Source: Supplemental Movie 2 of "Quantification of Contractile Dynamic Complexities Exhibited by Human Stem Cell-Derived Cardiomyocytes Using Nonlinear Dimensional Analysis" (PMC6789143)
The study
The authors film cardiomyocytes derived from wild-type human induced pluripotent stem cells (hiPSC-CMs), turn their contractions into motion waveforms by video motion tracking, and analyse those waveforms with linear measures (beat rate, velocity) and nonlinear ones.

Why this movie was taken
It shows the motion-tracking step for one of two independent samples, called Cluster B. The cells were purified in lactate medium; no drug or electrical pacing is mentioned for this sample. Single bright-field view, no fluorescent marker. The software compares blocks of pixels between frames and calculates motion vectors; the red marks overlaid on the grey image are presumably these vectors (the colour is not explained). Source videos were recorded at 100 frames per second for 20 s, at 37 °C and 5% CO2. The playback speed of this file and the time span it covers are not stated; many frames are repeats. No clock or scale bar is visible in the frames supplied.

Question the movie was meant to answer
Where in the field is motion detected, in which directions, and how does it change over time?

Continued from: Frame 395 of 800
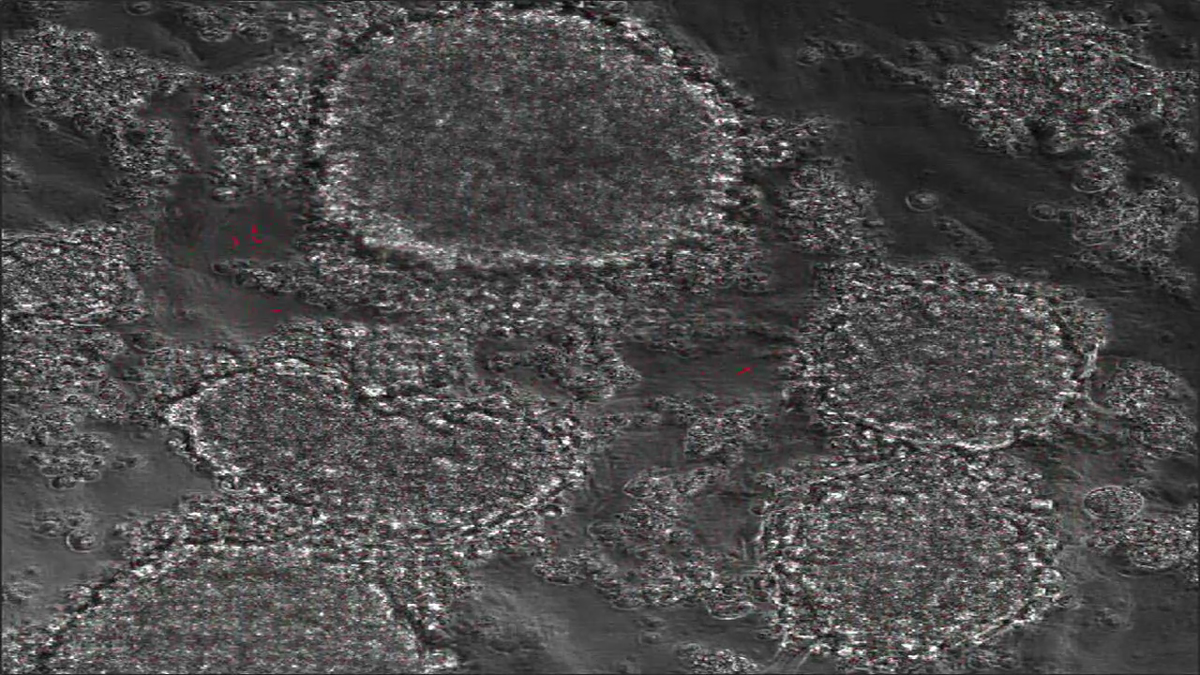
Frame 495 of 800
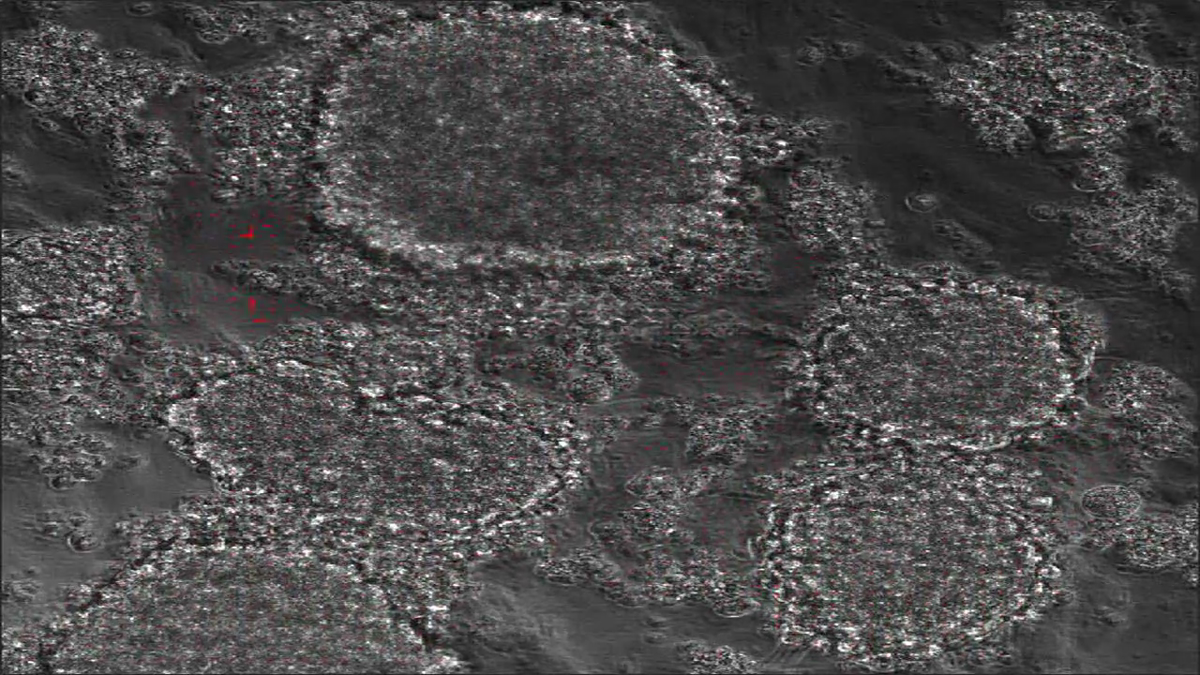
The culture has fired a third beat and is now in its held, shortened phase. The cells rested well into this interval. The upper-right group then shortened first, the lower-right cluster just after it, and the upper right-hand, largest, left-hand and bottom-left clusters followed, the same broad order as before. Onset comes about 177 file frames after the second beat, as the second did after the first, so the spontaneous pacemaker is very regular, although the file does not give a true rate.

Motion has nearly stopped, but the tissue is not at rest. The lower-right cluster still has about 2.6% less projected area than in diastole, its upper neighbour about 2% and the left-hand cluster about 1%, so myosin is probably still holding tension on calcium-activated filaments. The upper-right group is already past its peak and slowly re-expanding, while the left side has only just reached full shortening; systole is offset across the culture.

The junction of the right-hand pair has shifted sideways as far as the tissue around it, so the two clusters slide along their border as they contract.

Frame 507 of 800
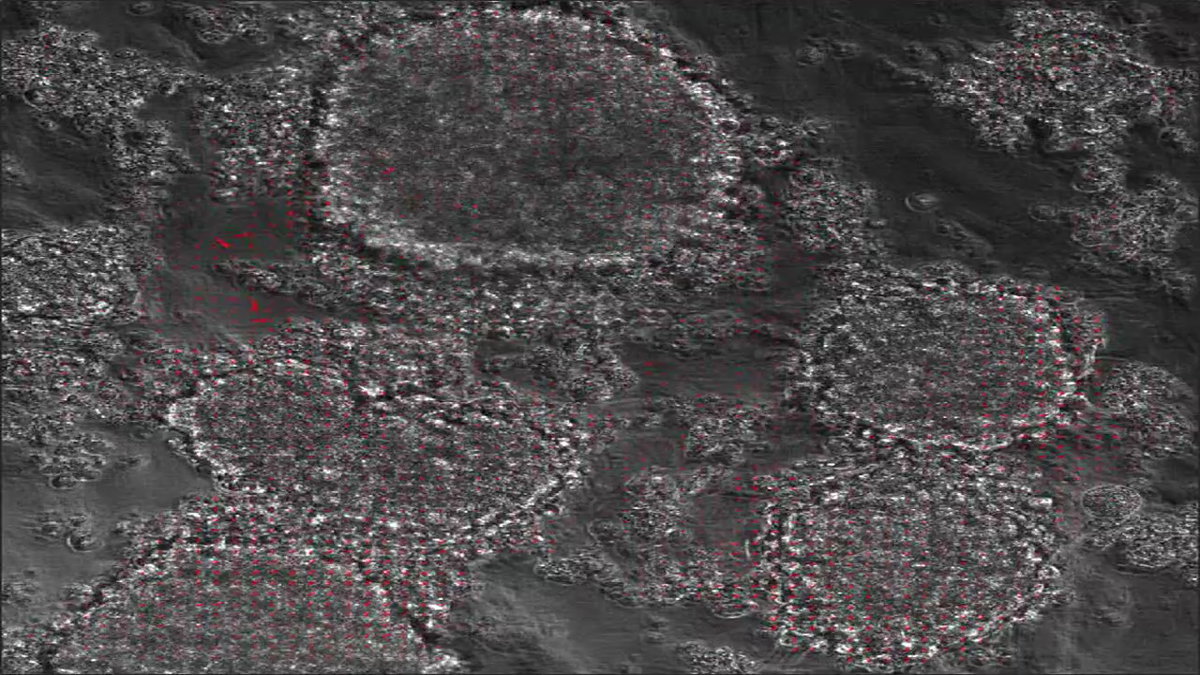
The culture is now relaxing from its third beat, and the regions are at different stages. The second bout has followed the hold, and the clusters are re-expanding along the paths by which they drew in. Calcium is probably being pumped back into the sarcoplasmic reticulum or extruded, so myosin detaches and stored strain is released.

The upper-right group has recovered most of its lost area, although it stays displaced as a body. The right-hand pair still has about 60% of its peak shortening, the largest cluster about two thirds, and the left-hand and bottom-left clusters nearly 90%. Cells that shortened first are thus relaxing first, which fits activation spreading from the upper right, though local differences in calcium removal could add to it.

The dense vectors on the bottom-left cluster do not mark recoil yet. It is being carried toward the right while still contracted, probably because neighbours have slackened before it has. The lower-left part of the lower-right cluster and the outer side of the cluster above move fastest on the right, with their junction moving at comparable speed.

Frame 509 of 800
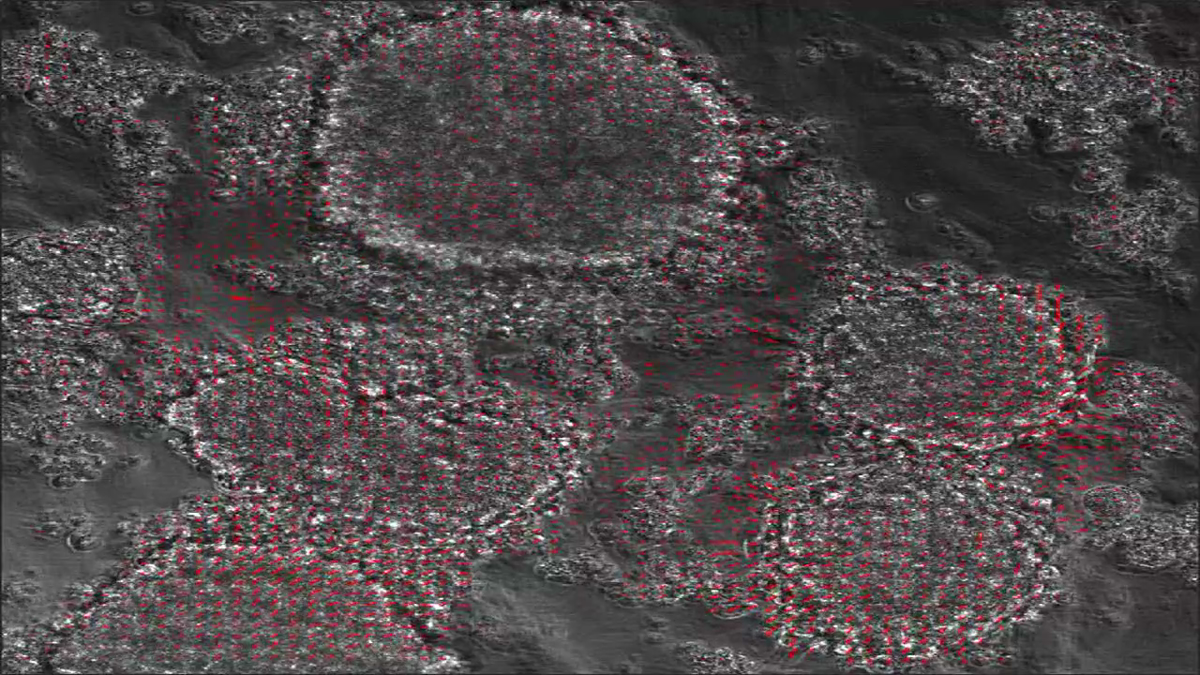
The culture's relaxation is speeding up toward its fastest phase as calcium presumably leaves the cytosol, myosin detaches and elastic strain is released. Tissue speed rises only modestly over this short interval, so the much longer vectors exaggerate the acceleration. Motion is strongest along the outer side of the upper right-hand cluster, in the lower-left part of the lower-right cluster and in the bottom-left cluster. The loose upper-right group moves little because it has already regained its area.

The axes now make sense. The upper right-hand cluster expands while shifting toward its outer side, and the lower one expands while shifting the opposite way, so the pair slides back along its shared border. The vectors running parallel to the upper cluster's rim fit this combination of outward recoil and sideways sliding, shaped by local attachments, and the opposite shifts rule out a uniform field movement.

The bottom-left cluster is still largely contracted and is still being carried toward the lower-right one. Its vectors therefore report mainly displacement, while the right-hand pair's report genuine re-expansion.

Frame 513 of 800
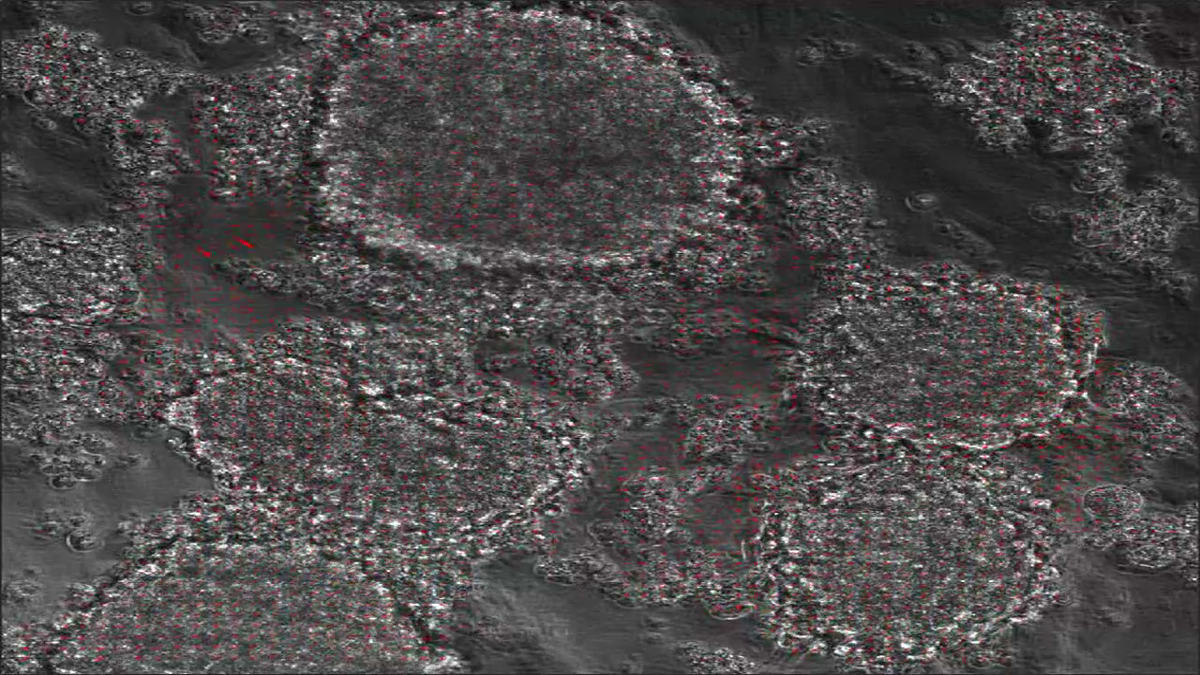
The right-hand pair is at or just past its fastest recoil, and the culture has not yet slowed as much as its vectors suggest. The marks have shrunk sharply, but tissue speed has changed little: the lower-right cluster has almost regained its resting area, its upper neighbour and the largest cluster have recovered most of theirs, and all are still moving. Few myosin heads probably remain attached on the right, where stored strain now drives the movement.

The left side lags. The left-hand cluster keeps more than half of its shortening, and the bottom-left cluster is re-expanding while still being carried toward the right at nearly its top speed. The upper-right group has swelled slightly past its resting area but has not returned to its place, so its cells have relaxed while attachments or neighbours still hold it displaced. Area and position thus report different things, local relaxation and the force balance of the network.

The long vectors beside the largest cluster remain mainly noise.

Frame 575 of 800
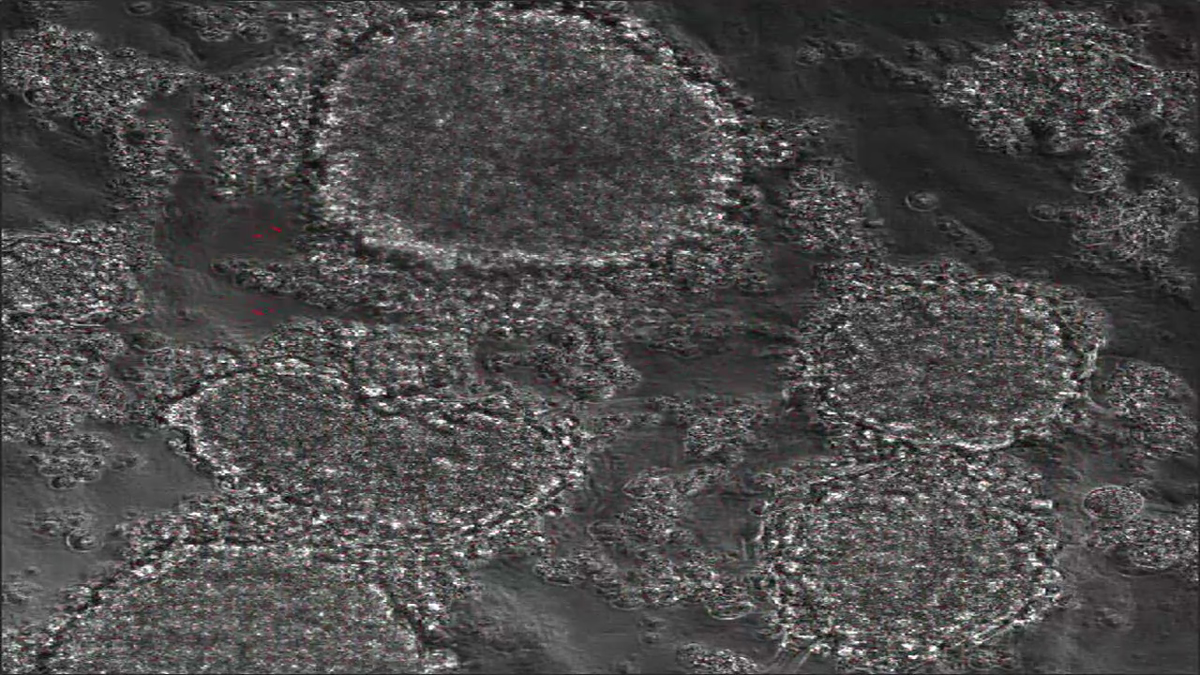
The culture has completed its third beat and settled into diastole, but it did not simply coast to a stop. Early in the interval the right-hand pair swelled about half a percent past its resting area and the lower-right cluster shifted past its resting place, toward the bottom-left one. The bottom-left cluster moved the other way, reached its furthest displacement, then swung back as the pair settled. A strip of loose material beside the lower-right cluster was still compressed while that cluster had re-expanded, so either late-relaxing cells there were pulling both clusters together or the swelling cluster was squeezing it.

A slow tail followed. The bottom-left and left-hand clusters, the upper-right group and the left side of the lower-right cluster crept back long after the upper right-hand cluster had nearly stopped. The bottom-left cluster had largely regained its area by then, so its tail is mainly a return of position, which favours viscoelastic recoil or neighbouring pull over slow calcium removal.

Since then no cluster has moved coherently, as expected if calcium is low. At the earlier spacing, the next beat is not yet due. The few vectors beside the largest cluster remain noise.

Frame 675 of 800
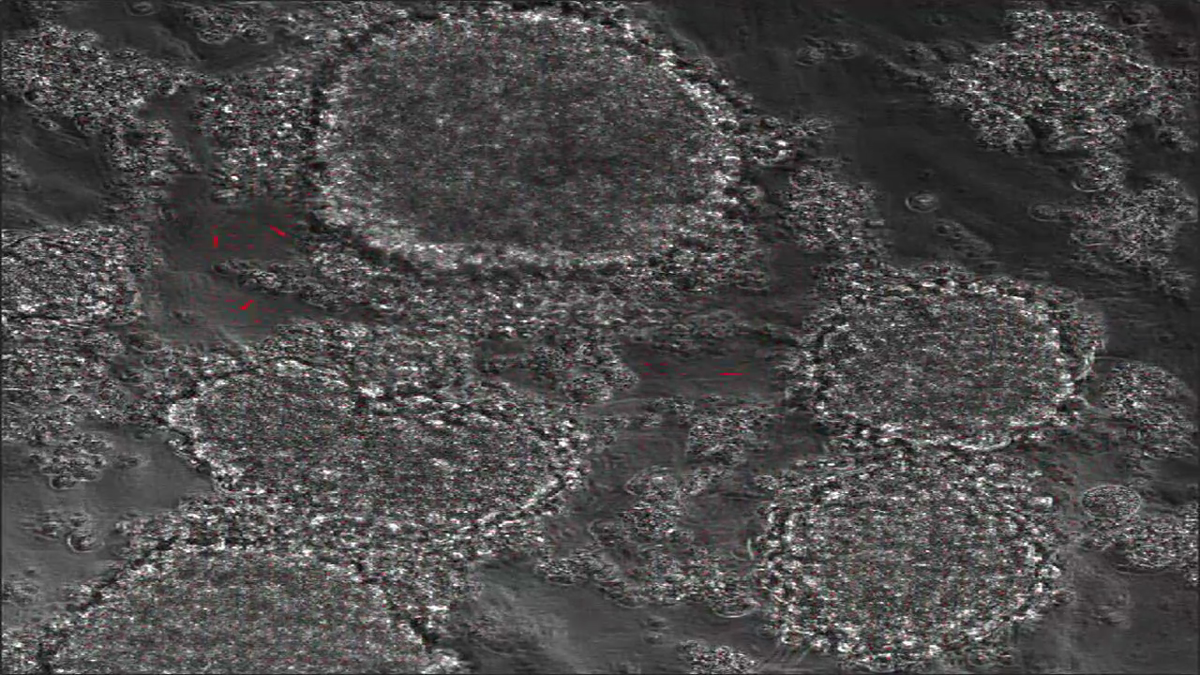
The culture has fired a fourth beat and is near the end of its held, shortened phase. It stayed at rest well into this interval. The upper-right group then shortened first, the lower-right cluster followed, and the upper right-hand, largest, left-hand and bottom-left clusters came in after them. Onset falls about 178 file frames after the third beat, close to the earlier spacing, which supports a regular spontaneous pacemaker, though the file gives no true rate.

Vectors have since nearly vanished from the clusters, yet the tissue is still clearly drawn in: by about 2.5% of projected area in the lower-right cluster, 2% in its upper neighbour and the upper-right group, and 1 to 1.5% in the others. Calcium is probably still on troponin in most cells. The upper-right group and the right-hand pair have already passed their peak and begun to re-expand slowly, while the largest and left-hand clusters are only now fully short. The right-hand pair's junction has moved sideways with the tissue around it.

The lone vector between the central and right-hand clusters has no moving neighbours, so it is probably noise.

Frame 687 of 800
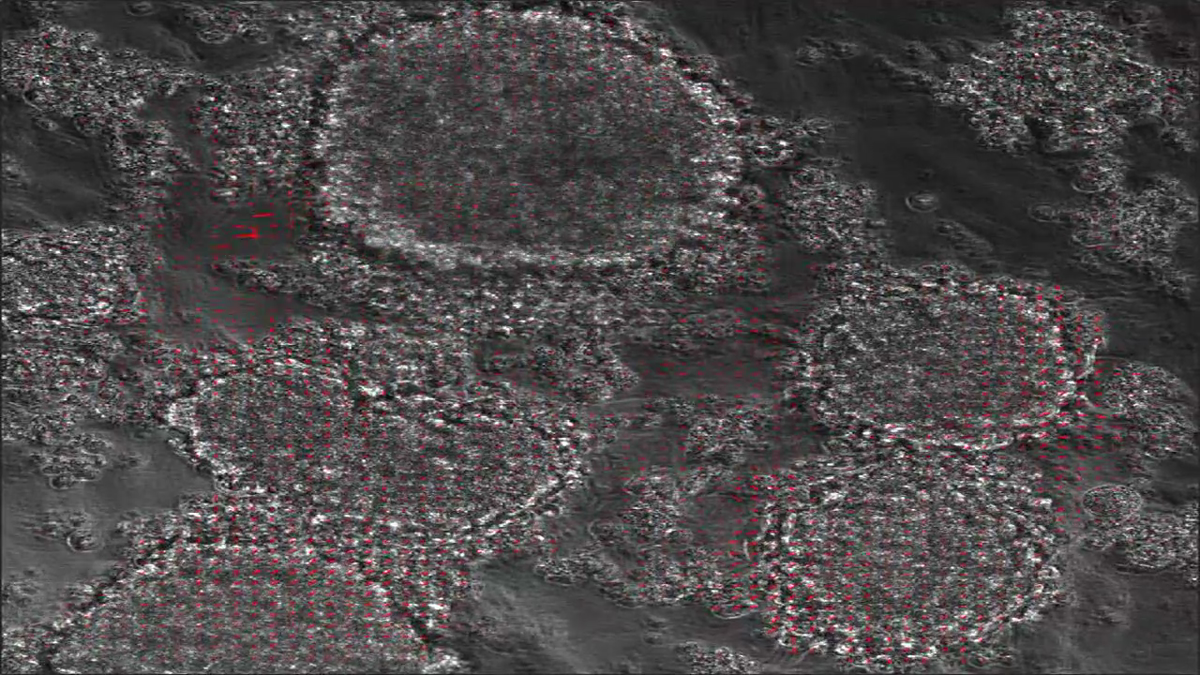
The culture is relaxing from its fourth beat: the hold has given way to recoil along the same paths, with calcium presumably leaving the cytosol and myosin detaching. The cycle now looks stereotyped, in its order as well as its timing.

The upper-right group has regained nearly all its area. The right-hand pair has lost more than half of its shortening and is moving fast, the largest cluster about two fifths, and the left-hand cluster about a fifth. The bottom-left cluster remains close to fully contracted, although its vectors are among the strongest. It is being carried toward the right, as in earlier beats, so its early motion in this bout is mainly displacement by a slackening network rather than recoil of its own.

Strong vectors cross the border between the bottom-left cluster and the one above, fading toward the latter's far left rim, so these two probably drag each other across their junction. The right-hand pair's border is also moving at a similar speed to the clusters, as the pair slides back along it.

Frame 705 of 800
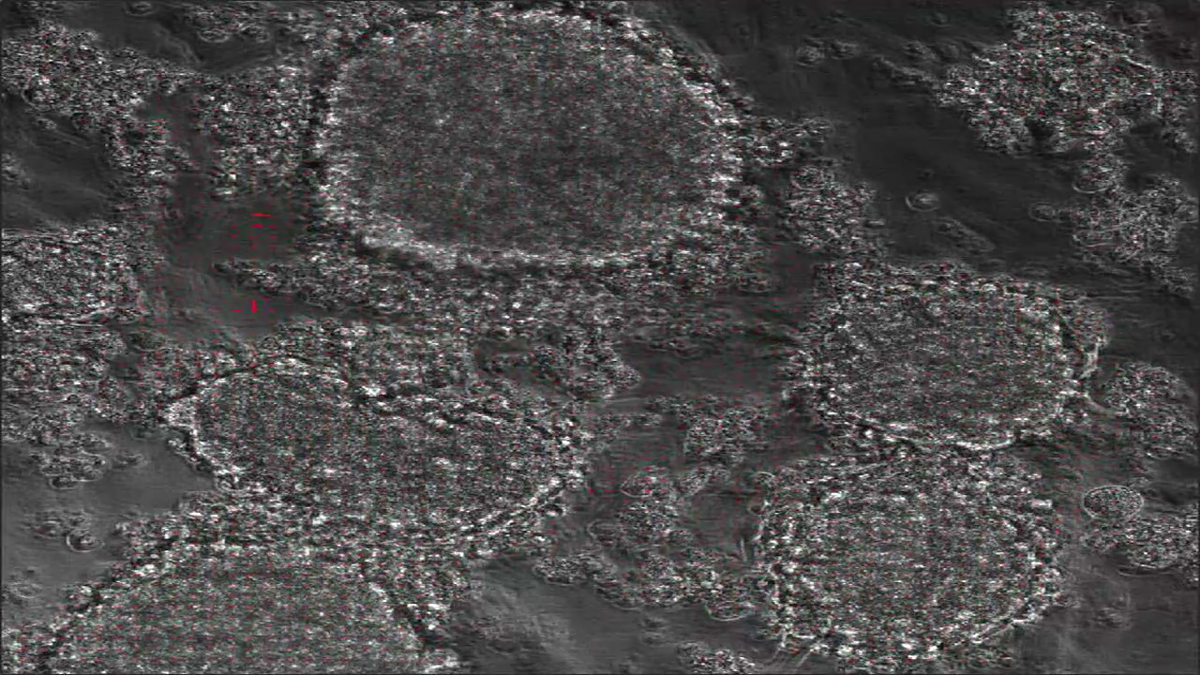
The culture is finishing relaxation from its fourth beat, and most clusters have nearly reached diastole. The right-hand pair re-expanded, swelled about half a percent past its resting area and has now settled back, which probably reflects stored elastic strain and the pull of material that relaxes at other times. The upper-right group also regained its area early but returned to its place later.

The bottom-left cluster was carried furthest to the right while its neighbours relaxed, re-expanded abruptly, and then swung back. It has recovered most of its area, yet it still sits displaced and moves longest of all. Its late tail is therefore mostly a return of position rather than late lengthening, so viscoelastic creep or neighbouring pull explains it better than slow calcium removal, although weak residual contraction is not excluded. The same sequence has followed every beat, so it is probably a stable property of this cell mass and its attachments. The faint marks left on other clusters may be slow settling or compression residue.

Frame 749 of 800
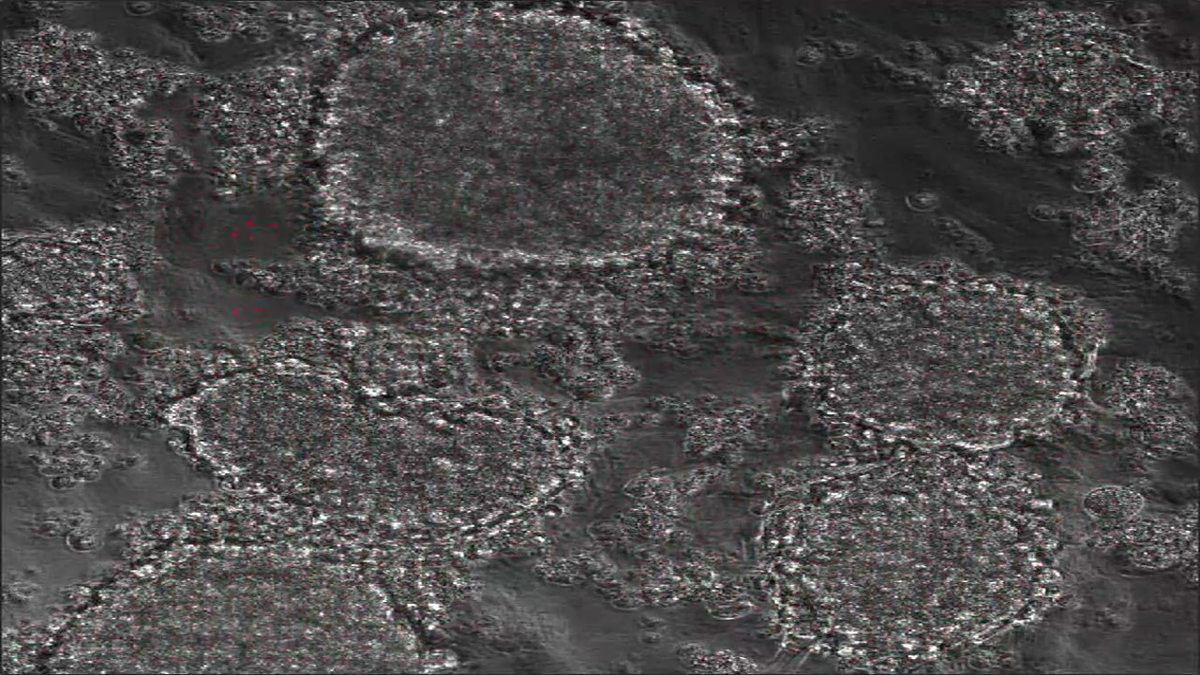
The culture has finished its fourth relaxation and settled into diastole. The last faint vectors, in the loose material above the left-hand cluster and between the central and lower-right clusters, fade early in the interval. After that no cluster rim or interior moves coherently. This is the fourth pair of bouts to end in a long shared rest, again favouring one shortening and one recoil per beat, and no cluster visibly beats on its own in between.

Mechanical rest need not mean electrical rest. In other work, hiPSC-derived cardiomyocytes often carry little of the inward-rectifier potassium current that holds adult ventricular cells at a stable resting voltage, so pacemaker and calcium-exchange currents can drift them toward threshold. Such drift is probably under way here, unseen by motion tracking. If the earlier spacing holds, the next beat is not yet due.

The vectors beside the largest cluster still flicker while neighbouring cells stay still, so they remain noise.

